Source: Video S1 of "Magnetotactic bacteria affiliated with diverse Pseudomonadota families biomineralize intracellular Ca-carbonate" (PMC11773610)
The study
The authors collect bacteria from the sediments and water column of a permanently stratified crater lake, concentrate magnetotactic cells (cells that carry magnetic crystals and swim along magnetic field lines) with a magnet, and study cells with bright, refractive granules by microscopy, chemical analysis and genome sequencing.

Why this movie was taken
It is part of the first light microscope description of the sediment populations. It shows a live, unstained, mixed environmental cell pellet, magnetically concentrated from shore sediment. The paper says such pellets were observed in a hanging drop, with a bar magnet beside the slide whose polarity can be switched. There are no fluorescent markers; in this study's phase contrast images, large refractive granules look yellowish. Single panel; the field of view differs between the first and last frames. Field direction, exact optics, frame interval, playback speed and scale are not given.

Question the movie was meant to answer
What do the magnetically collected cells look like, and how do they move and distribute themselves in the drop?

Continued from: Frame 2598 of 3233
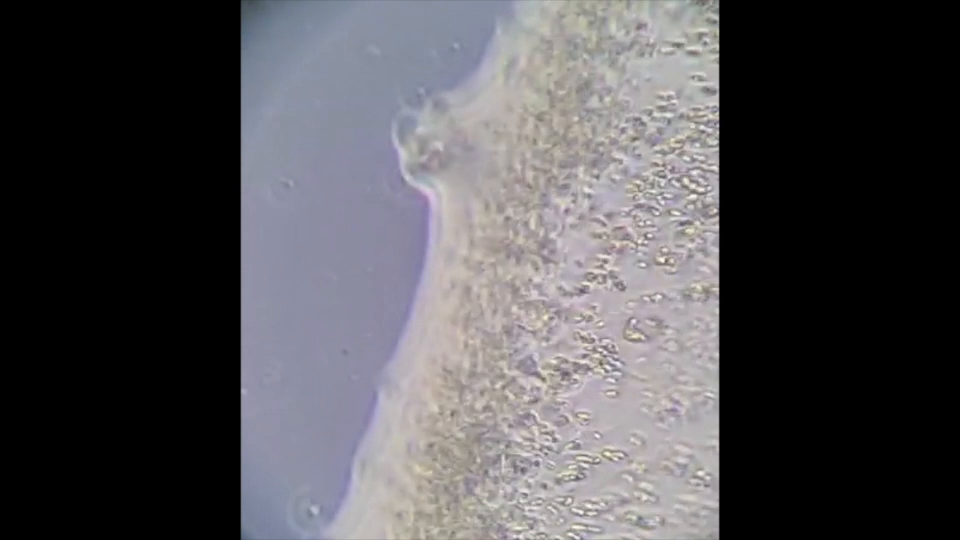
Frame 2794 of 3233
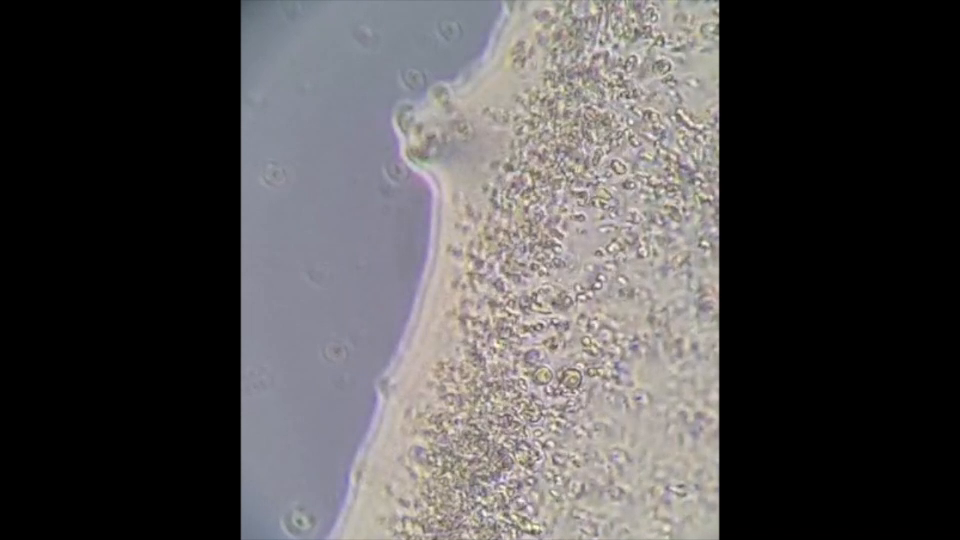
The margin crowd is a held accumulation with a restless core, not a front moving toward or away from the air. With the belt in focus, its outermost cells keep their places while the interface stays nearly still: one small cell lying crosswise in the strip barely moves. Deeper in the belt, small cells exchange places within a few frames until the pattern there is hardly recognizable, while a few bright rods on the inner flank stay put beside them. Because still and moving cells share the same focus, this is real motion. Continued swimming against a jammed front row would look like this, though jostling and Brownian motion contribute.

The strip stays nearly free of large refractive cells while in focus, so the gap is real for them, though its fine grain could hide tiny cells. Many outermost cells are small and point toward the edge. That fits magnetic guidance, but a wedge-thin drop or oxygen avoidance could set the limit.

This corrects the last note: the belt holds distinct ovoids and two-lobed bodies, and its fine grain and along-margin orientation came largely from blur.

Later, focus moves inward, blurring the outer cells and resolving larger rounded bodies, including two with refractive contents. This supports the sloping layer again and shows no migration.

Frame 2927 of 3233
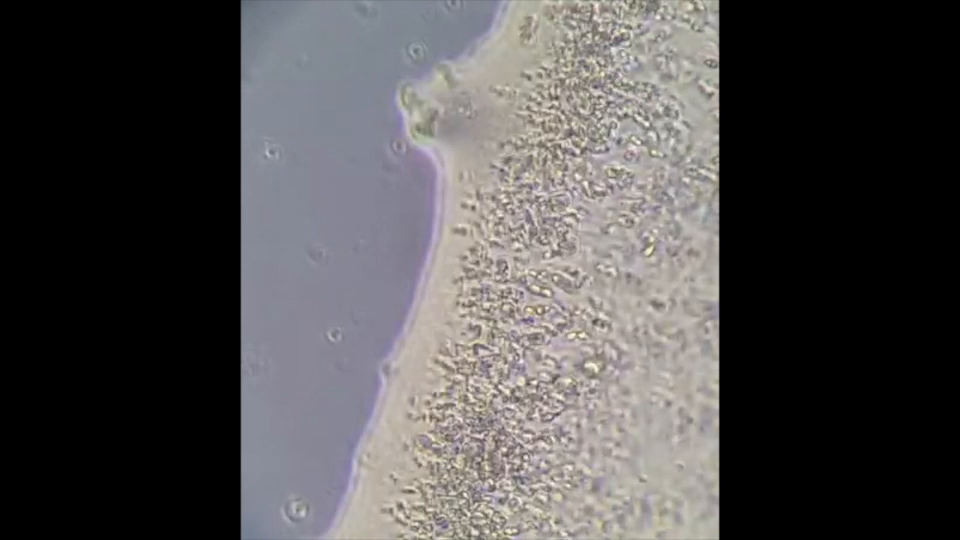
The margin crowd stays where it was, with neither a collective turn nor a retreat from the air. Focus lingered on the inner flank, then returned to the outer belt, so its apparent loss and recovery of outer cells are optical. The deeper part of the belt keeps rearranging even while focus is steady. Allowing for a small view shift, a steeply tilted two-lobed body beside the strip keeps its place and angle throughout, so it is probably stuck.

On the inner flank, a large rounded, refractive body creeps inward and slightly along the margin by about half its diameter, closing on a small bright cluster that itself shifts only a little. Its paler rounded neighbour on the belt side does not keep pace, so the gap between them widens. A two-lobed cell farther along the flank stays in place but swivels. Crawling, passive drift or jostling by swimmers could move the large body, which may be a protist, alga or giant bacterium; the displacement is too small to show directed swimming.

Back in focus, the outer belt ends in a ragged fringe of elongated cells, many tilted toward the interface. That fits magnetic alignment of cells pressing outward, but edge geometry could also orient them. The strip still holds few resolved cells, and its cause remains open.

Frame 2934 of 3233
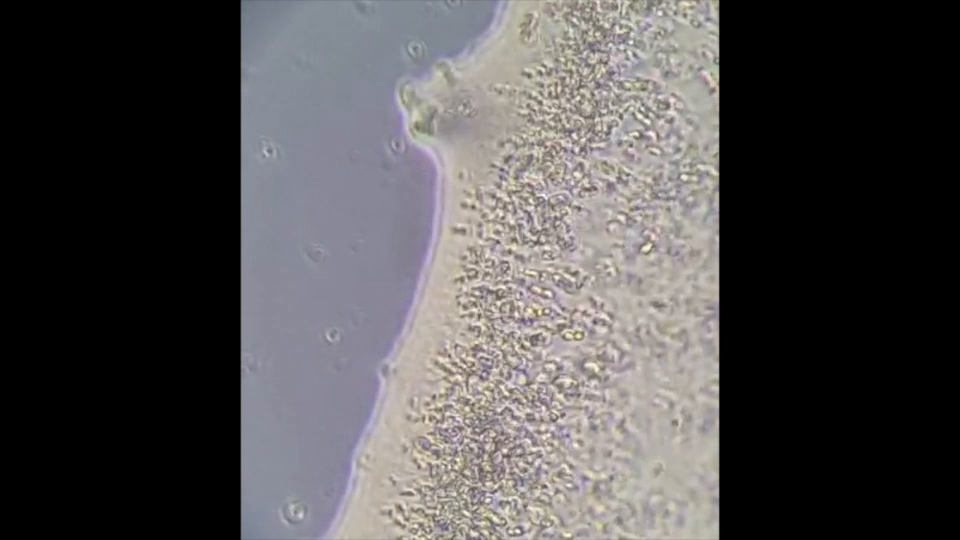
The margin crowd remains held against its limit over this short interval, but its looser inner flank is less static. The interface, the steeply tilted two-lobed body beside the strip and the small outermost crosswise cells all keep their places, so nothing has crossed the strip or retreated from it.

Inward of the belt, several bright ovoids and a very bright body also hold nearly the same spacing, while an elongated body near the inner edge of the view shifts slightly along the margin. Small dark bodies in the clearer liquid do not match their earlier positions. They could be free swimmers, drifting particles or cells changing depth, and a slight focus change adds to the uncertainty.

That focus change probably also resolves one bright cell in the inner belt into two rounded lobes lying crosswise. They fit paired refractive granules, as in this lake's polyphosphate-rich cocci, but a dividing pair would look similar. No collective turn is visible.

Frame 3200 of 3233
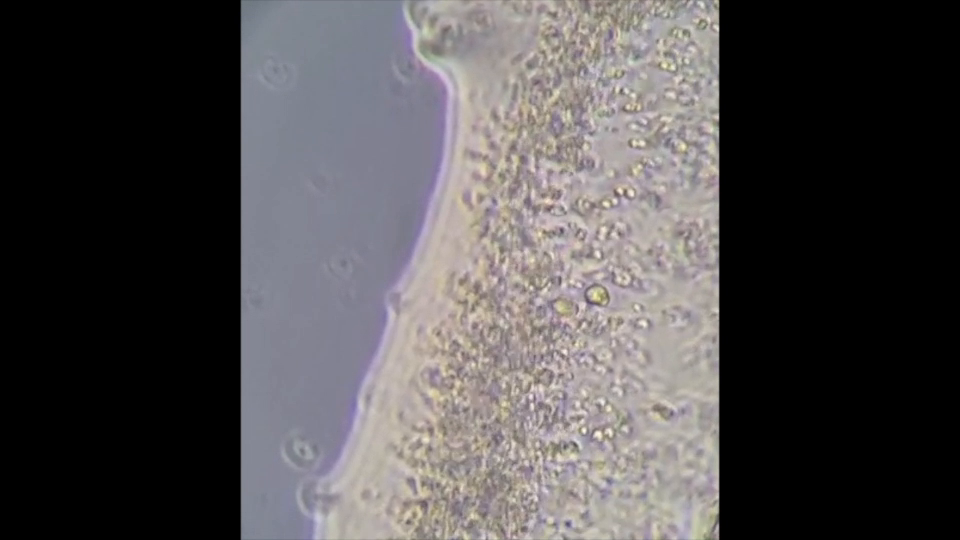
The margin crowd stays held to the end of this interval, with no turn, crossing of the strip or retreat, while its core keeps churning. Focus moves inward, returns briefly to the outer belt, then moves inward again, so the outer cells darken and seem to run along the margin, which is blur and not a new alignment. During stretches of steady focus, however, small cells deep in the belt change places within a few frames while the strip stays unchanged, so their motion is real.

On the inner flank, small two-lobed cells sharpen into a short slanted row beside a clear pocket. The row keeps roughly its arrangement relative to the interface, so these cells are probably held on the sloping layer. Their paired bright lobes again fit refractive granules, though division remains possible.

Two large rounded bodies show real, slow movement. The refractive inner one stays put relative to the interface, while its paler neighbour, at first nearly touching it, edges away toward the belt late in the interval. Jostling by swimmers, drift or weak crawling could do this. They could be giant granule-filled bacteria, protists or algae; their contents are unidentified.

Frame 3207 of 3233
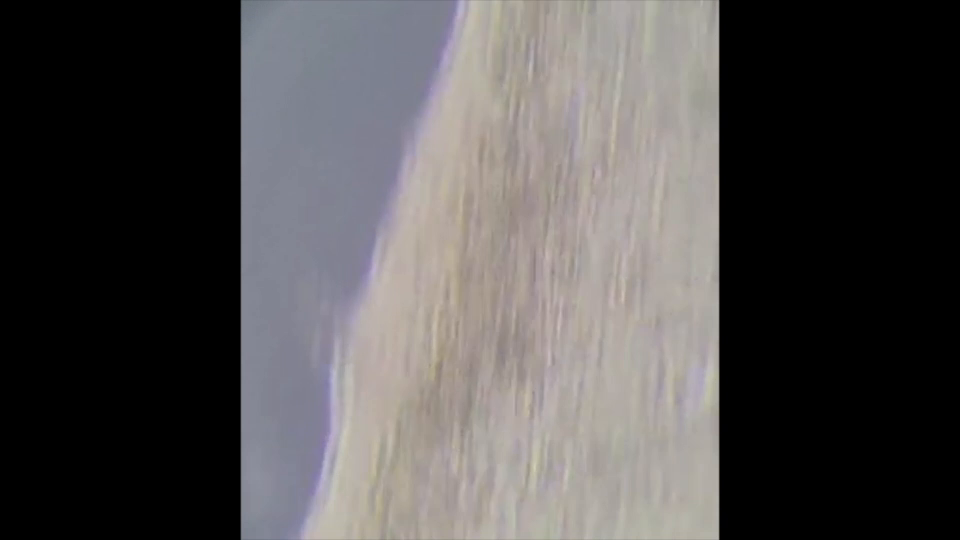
The margin crowd shows no detectable response here: the view slides along the air-water interface, smearing cells into parallel streaks. The streaks are therefore not evidence of cells turning or streaming along the edge. The trapped lump leaves view and a lower kink in the interface appears to shift up, as expected if the whole drop edge moves past together.

The newly entered stretch of margin still has the same order: a pale strip beside the air, then a darker, denser belt, then a paler interior. The accumulation thus extends along the edge beyond the patch followed so far, and its outer limit broadly follows the interface. That makes a purely local obstacle, such as the lump, an unlikely cause of the gap. Oxygen entering from the air and a thinning drop edge would both follow the interface, so they remain unseparated. Blur hides the strip's true occupancy, and individual swimming cannot be judged.

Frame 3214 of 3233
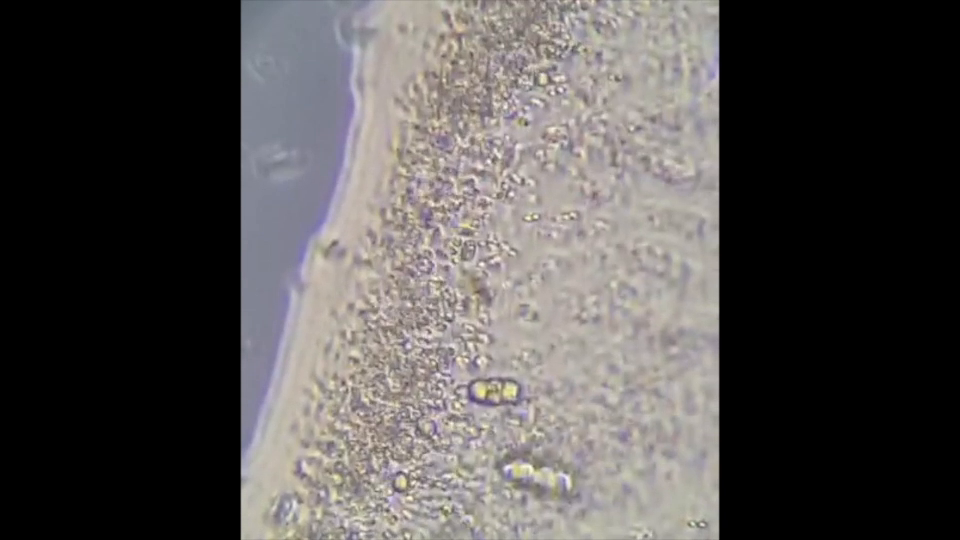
The margin crowd is just as sharply limited in this newly entered stretch, so the accumulation and its gap are a property of the drop edge and not of one patch. As the view comes to rest, the streaks resolve into a dense belt of small cells, with a strip beside the air that holds few resolved cells even in focus. The gap is therefore not only blur, though its width varies and its cause stays open.

Many outermost cells are elongated and tilt toward the interface, especially higher up the edge, as expected if magnetic torque or edge geometry orients them; deeper in the belt, crowding leaves orientations mixed.

At the belt's inner edge, a large, rigid-looking capsule with two yellowish refractive blocks shifts with the interface, so it is held in place. A granule-filled giant bacterium or an alga such as a diatom would fit. A bright, lobed body beside it also stays put. Small bright pairs farther in could be paired granules or dividing cells. No collective turn or crossing is visible.

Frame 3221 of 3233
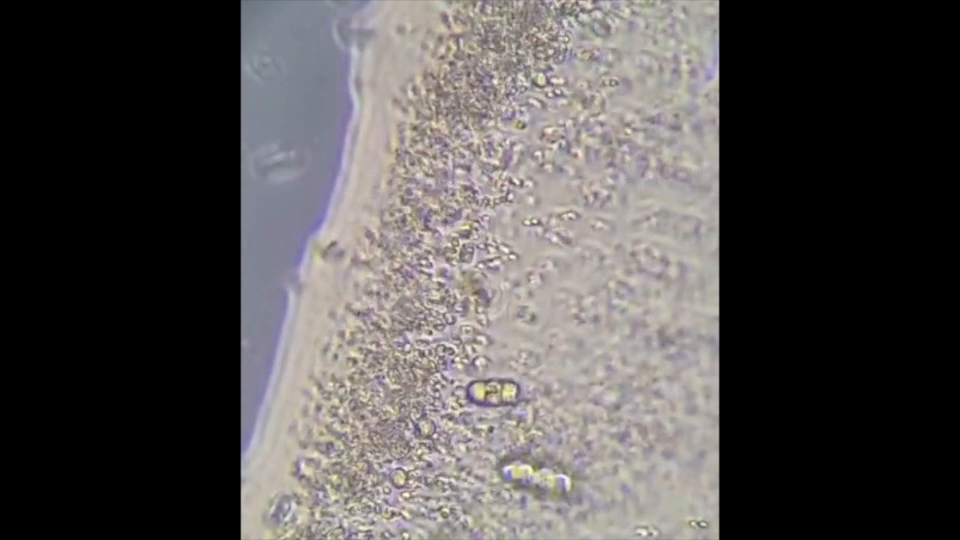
The margin crowd is still held against its limit, but small members on its loose inner flank are not rigidly fixed. The interface, the two-block capsule and the lobed body beside it keep their places almost exactly, which rules out a view shift large enough to explain the local changes. Beyond the belt's inner edge, one of two neighbouring bright paired cells slides by about half its length along the margin and changes tilt, while the other stays put. A rounded refractive body nearer the air also shifts slightly. Brownian jostling, pushing by neighbours or weak swimming on the slope could do this; the steps are too short to show guided travel.

A slender cell beside the pairs and a slanted row of ovoids now read more clearly, probably through a slight inward focus change, though the slender cell could have moved in. Most of these cells lie crosswise or slanted, consistent with partial magnetic alignment. No crossing of the strip or collective turn is visible.

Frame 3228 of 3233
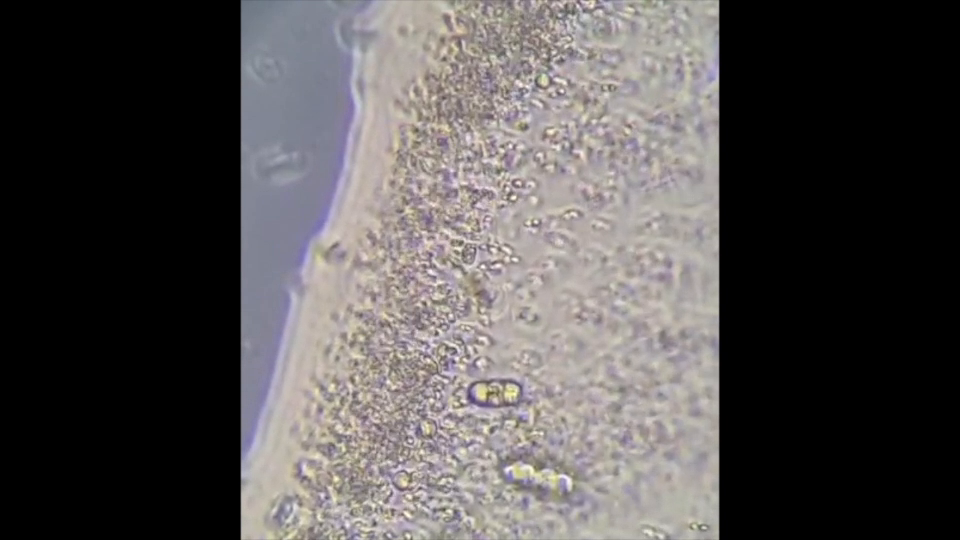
The margin crowd remains a held accumulation, with small, uncoordinated movements in its core and on its flank. The air-water interface and the outer limit keep their places, and no cell is seen crossing the strip. Deep in the belt, the pattern of small cells goes on changing while the strip beside it looks the same. On the inner flank, both bright paired cells next to the clear pocket nearly hold position and tilt, so the slide noted earlier did not continue. That favours jostling over guided swimming, though a cell swimming against the slope could also stall.

Farther along the flank, one bright elongated cell moves inward by roughly a third of its length while the pair beside it barely shifts, so local movement persists. At the belt's inner edge, a row of small cells gives way to two distinct ovoids, and a bright elongated cell is lost from view. Cells may have moved, but a focus change that also sharpens a round refractive body could explain this. The two-block capsule and lobed body shift inward together very slightly, probably for the same optical reason. No collective turn is visible, and the gap's cause stays open.

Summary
In magnetotactic bacteria generally, magnetosome chains align the cell with the field, flagella propel it, and oxygen or redox sensing biases its direction. Such guided swimming probably built the crowd seen here, which was already in place at frame 1: a dense belt along the drop's margin, separated from the air by a sparsely occupied strip. The belt's outermost cells hold still while the cells in its core change places within a few frames, early (frames 1–64) and late (2665–2965). In the drop's interior (about frames 365–2425), the cells probably lie on a sloping layer, most likely the curved air-water surface. There, some bodies stay fixed while others shift, turn or creep independently: a segmented body slides toward the margin as a bulky neighbour slides inward (865–925), and a beaded rod swings repeatedly in place (1273–1315). Belt and strip were still there when the view returned (2591–3200) and along a new stretch of margin (3214–3228). No collective turn, stream or crossing of the strip was visible, and no field reversal could be recognised.

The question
The movie answers partly. Appearance is shown well: a mixed community of small ovoids and rods, many with two bright lobes, plus larger compartmented cells and segmented filaments (frames 484, 2255). Several ovoids hold two bodies within one outline, favouring inclusions, but their chemistry is unseen; polyphosphate and calcium carbonate inclusions are both known in this lake's magnetotactic bacteria (PMC8786505). Distribution is also clear: a belt along the margin with a cell-poor strip outside it (frames 1, 2934, 3228), and patchy occupation of the interior. Movement is answered in part. When focus is steady, most cells move by less than their own length over a few tens of frames, in different directions and beside neighbours that stay still, so flow and view shifts are excluded as the common cause. Active rotation is likely in the beaded rod, but long directed runs and magnetic control are not demonstrated. Without a frame interval or scale, no speed can be given.

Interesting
1. The cell-poor strip follows the interface along separate stretches of margin (frames 1, 2934, 3228). Cells may avoid oxygen, or the thinning drop edge may exclude them. I am confident of the gap for larger cells, not of its cause. Oxygen microsensors, nitrogen replacing air, and killed cells pulled by the same magnet would separate these.

2. A restless core sits behind a still front row (frames 2665–2767), and alignment is only partial: many elongated cells lie crosswise, while others stand steeply among them (frames 484, 2255). Cells may keep swimming against a jammed limit, or merely jostle; the steep ones may be non-magnetic, stuck or crowded. I am confident of the contrast in movement, less of its cause. Tracking single cells while the field is rotated or removed, with killed cells as a control, would test this.

3. Some large bodies in this magnetically collected pellet move: the segmented body (865–925), the beaded rod (1273–1315) and a rocking bulky body (2359–2425). Others, such as a rigid-looking capsule with two refractive blocks (3228), do not. They could be giant granule-filled bacteria, algae or protists; the packed compartments recall the carbonate bodies of the giant bacterium Achromatium (PMC6995342), but that is a guess. Their movement is certain, their identity and magnetism are not. Field reversal, chlorophyll autofluorescence, DNA and polyphosphate staining, and single-cell sequencing would help.

